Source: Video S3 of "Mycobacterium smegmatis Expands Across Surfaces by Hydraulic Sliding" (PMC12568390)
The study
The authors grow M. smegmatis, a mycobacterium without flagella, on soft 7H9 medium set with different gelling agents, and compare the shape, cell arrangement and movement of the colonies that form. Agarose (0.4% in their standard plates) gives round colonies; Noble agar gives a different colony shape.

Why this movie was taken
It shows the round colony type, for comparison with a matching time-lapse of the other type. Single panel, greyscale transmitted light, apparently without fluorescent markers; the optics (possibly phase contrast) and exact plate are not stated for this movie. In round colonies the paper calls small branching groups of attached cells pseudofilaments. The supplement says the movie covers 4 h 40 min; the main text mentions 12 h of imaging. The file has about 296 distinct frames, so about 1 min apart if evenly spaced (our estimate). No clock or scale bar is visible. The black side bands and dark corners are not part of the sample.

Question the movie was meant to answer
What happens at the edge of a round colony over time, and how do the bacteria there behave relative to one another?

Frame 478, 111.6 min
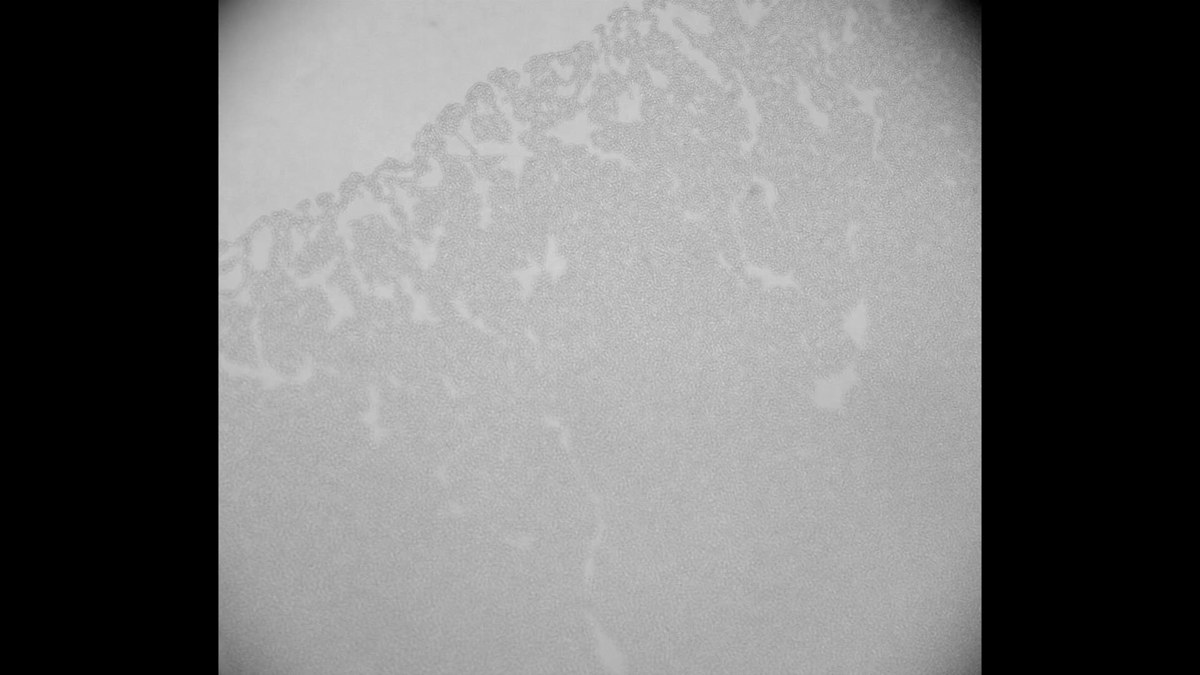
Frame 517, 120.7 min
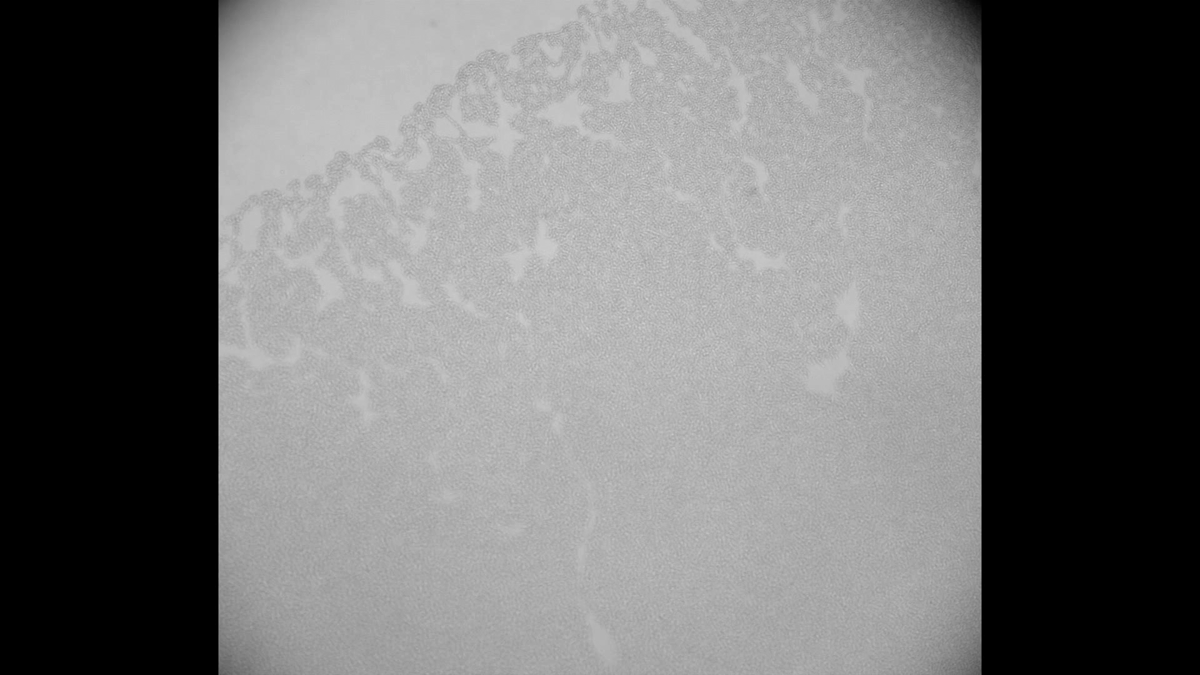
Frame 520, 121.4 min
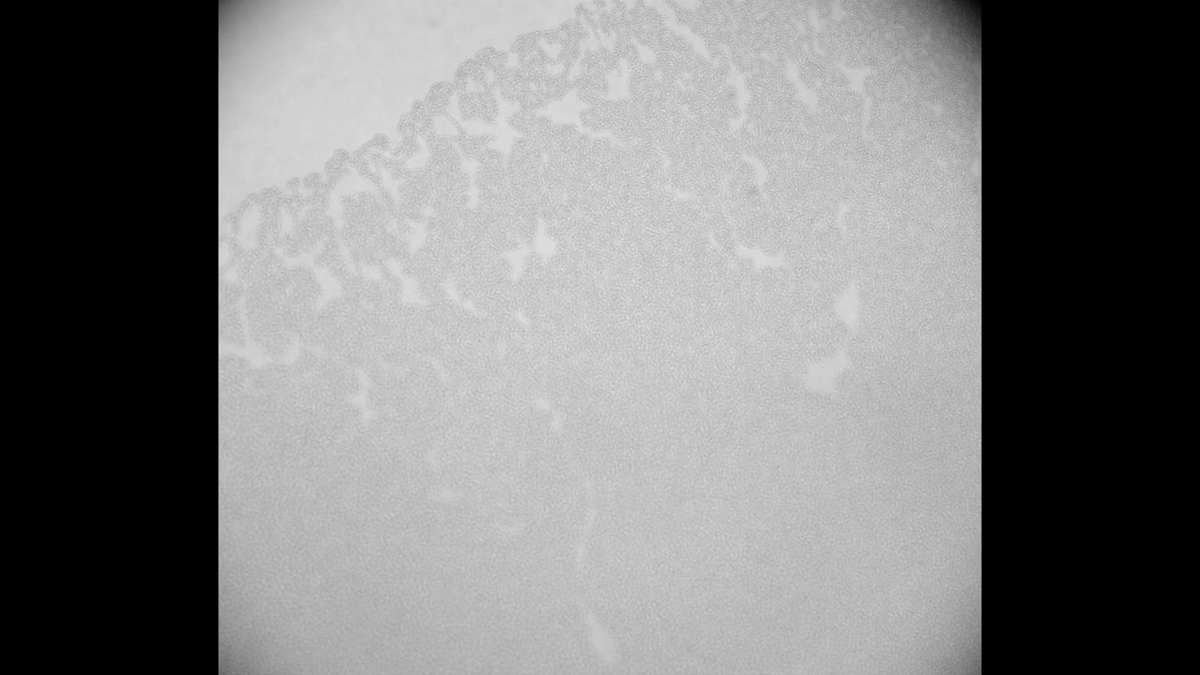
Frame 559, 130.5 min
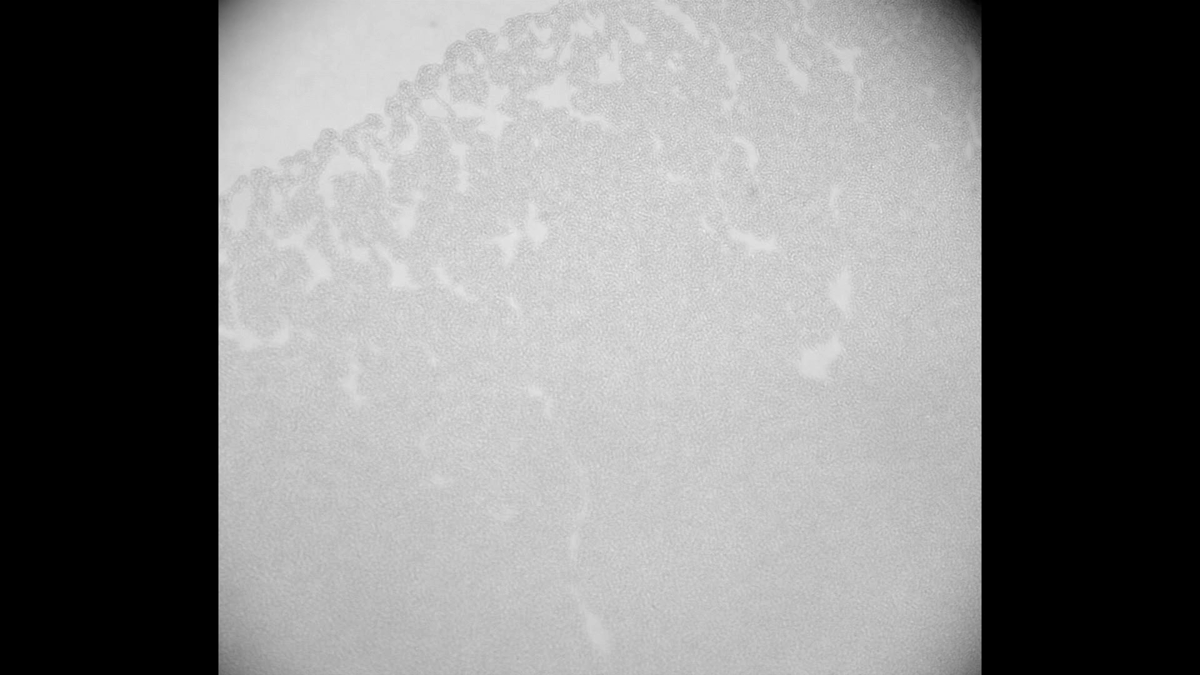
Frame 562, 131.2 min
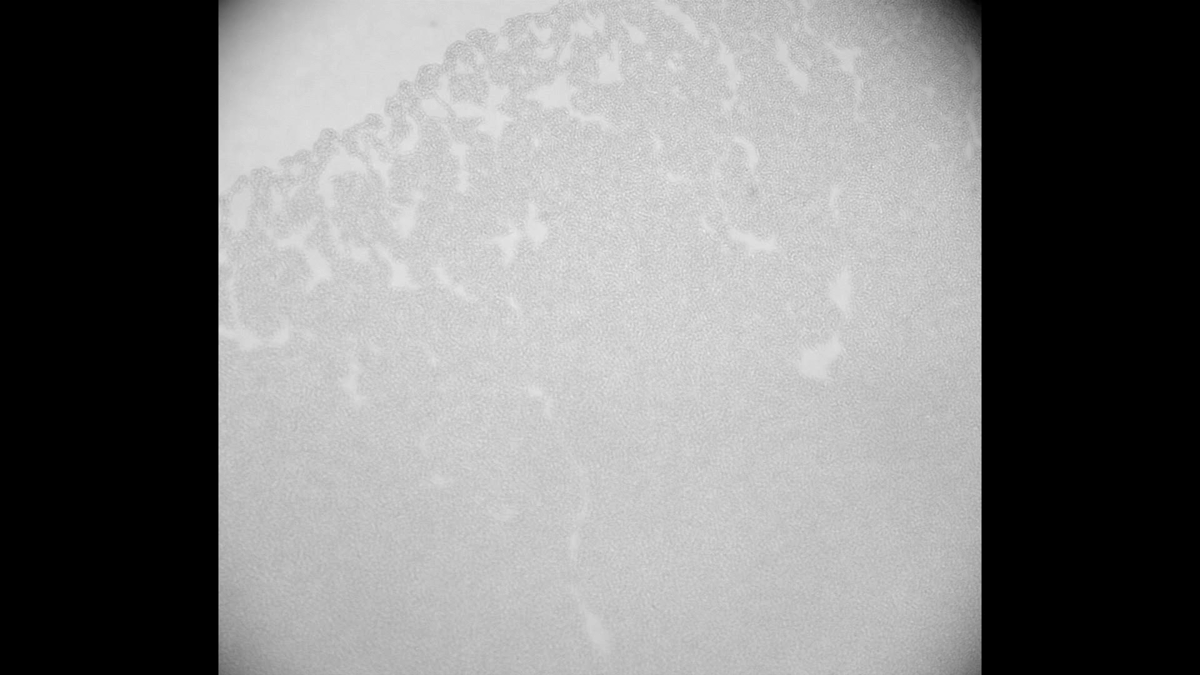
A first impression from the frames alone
The same cells slow down over hours although the mesh ahead keeps stretching. Seen: the two-lobed gap moves less in each successive 35 min, ending at roughly half its pace near 110-140 min by my contact-sheet estimate, and the deepest gap slows proportionally more. The stretch between them stays near 6-8% per 35 min. Established kinematics: in a sheet growing uniformly from a fixed base, a material point should speed up, because the tissue behind it keeps enlarging. The note's explanation, that only deeper cells remain in view, does not account for the slowing of one tracked gap. Inference: the region that stops contributing push may be moving outward behind the front, so that growth or mobility is confined to a travelling marginal belt and cells are left behind. A long tail of the early pressure release is the main alternative.

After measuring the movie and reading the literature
Sheet behind a spreading mycobacterial colony edge slows down
In one filmed round Mycobacterium smegmatis colony, all seven tracked gaps between cells slowed, six of them by about 43-64% in just over two hours, while the sheet around them kept stretching by roughly 10-13% per hour.

The cause of this slowing could not be tested: there is one round colony, no growth label and no view of its interior.

A round M. smegmatis colony spreads as a sheet of attached cells. The paper says the cells are pushed evenly from behind and do not move relative to each other. The first reader saw individual gaps slow for hours while the sheet kept stretching.

That observation holds. All seven gaps tracked slow down. Between 112 and 280 min the two-lobed gap falls from 1.99 to 1.14 px/min and the largest gap from 1.63 to 0.62; the deepest, lens-shaped gap falls from 0.62 to 0.24 after 175 min. The tissue meanwhile stretches along the direction of advance at about 0.12-0.135 per hour, easing to about 0.10, with little widening. One speck in the specimen plane stays put while cells pass it, so drift is very unlikely. Even frame timing is assumed.

What is lost is mainly shared: six of six gaps followed from 112 min lose 0.85-1.04 px/min whatever their depth. A sheet growing uniformly from a fixed base would speed up. The simplest reading is that the push from deeper tissue fades. Gap areas shrank in seven of seven, though contrast also dropped in six, so filling in by growth is suggested, not shown.

The reader's further idea, a travelling belt with a stopped zone moving outward, is only partly supported. Using the same landmarks, the extrapolated zero-velocity point comes closer to the two-lobed gap, from about 1500±380 to 640±30 px. But measured from the visible front this distance rose before 96 min and was flat from 108 to 165 min; it falls only after the front has left the view. No stopped tissue is seen: the deepest visible tissue still moves at 0.13 px/min. Cells simply falling behind a steady profile account for 14-62% of the slowing, depending on the gap.

The main rival is the tail of an early surge at 14-20 px/min. Speeds then dropped, rose at 60-110 min and declined almost linearly, which argues against a simple tail without excluding it. The digitate movie lacks a comparable steady slowing of channel aggregates, a weak control.

The paper does not report the slowing. Marginal growth zones are well known, nearest in E. coli, where the profile is narrow and stationary. What is left as new is a wide, declining profile in one mycobacterial colony. Imaging growth over a wider field in several colonies would decide.

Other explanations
1. Stage or agar drift: very unlikely (<3%). A single specimen-plane speck is stable while cells pass.
2. Uneven frame timing: not checkable. It cannot change the zero-velocity distance, which falls, but absolute speeds and the rise at 60 min depend on it (5-10%).
3. Long tail of the early surge: the sheet is still for ~16 min, then moves at 14-20 px/min. Against: speed fell to 1.5-1.9 at 40-57 min, rose to 2.0-2.6 at 60-110, then declined; a constant deceleration fits about as well as an exponential, whose end speed ran to negative bounds. For: a large transient did occur and unseen interior pressure could relax in this way. About 30%.
4. Steady travelling profile, cells falling back: contributes 14-62% by gap; as the whole explanation about 10%, because speed at fixed distance also falls, modestly (1.78 to 1.58 from 122 to 165 min) while the front is measured.
5. Drying, cooling or rising friction in the dish: general growth slowdown should reduce strain in step; strain held to ~200 min, then eased, so a late part is possible (about 20%, overlapping the best reading).
6. Only deeper cells remaining in view: refuted for the 7 tracked gaps.

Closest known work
Nearest: PMC6411370 (passages opened; E. coli on hard agar, model plus experiment). Same: a near-linear radial velocity profile in a margin, with deeper cells no longer contributing sideways. Differs: that profile is stationary and about 20 um wide; here it drops over hours and extends beyond the field.
PMC12106844 (passages opened): constant-width peripheral monolayer gives linear expansion. Differs: no falling profile.
PMC12919038 (passages opened; B. subtilis preprint): a sporulation wave advances behind a growing edge, and can gain on it. Same idea of an inactive zone advancing; differs in organism and readout.
PMC5296600 (passages opened): only B. subtilis swarm tips multiply and leave quiescent cells. Differs: active swarming.
PMC12568390 (source): does not measure it.
Martinez 1999: not opened, known only as quoted in the source.
Mycobacterial searches returned no velocity-field study.
Left as new: the non-stationary, wide velocity profile in one sliding mycobacterial colony.

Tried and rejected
Affine flow fits at 46 and 57 min gave false negative strain because bare agar was included; redone behind the front only. Dense fields without static-pattern subtraction had false zero vectors. One dense-flow script returned nothing. Exponential fits ran to bounds and were not used. Front detections before ~30 min were contaminated by dust. Tracks near camera dust redone with dust masked. My first estimate that falling behind explains 20-30% was too narrow: measured 14-62%. My first claim that the belt narrows steadily from 69 min did not hold: flat from 108 to 165 min relative to the measured front.

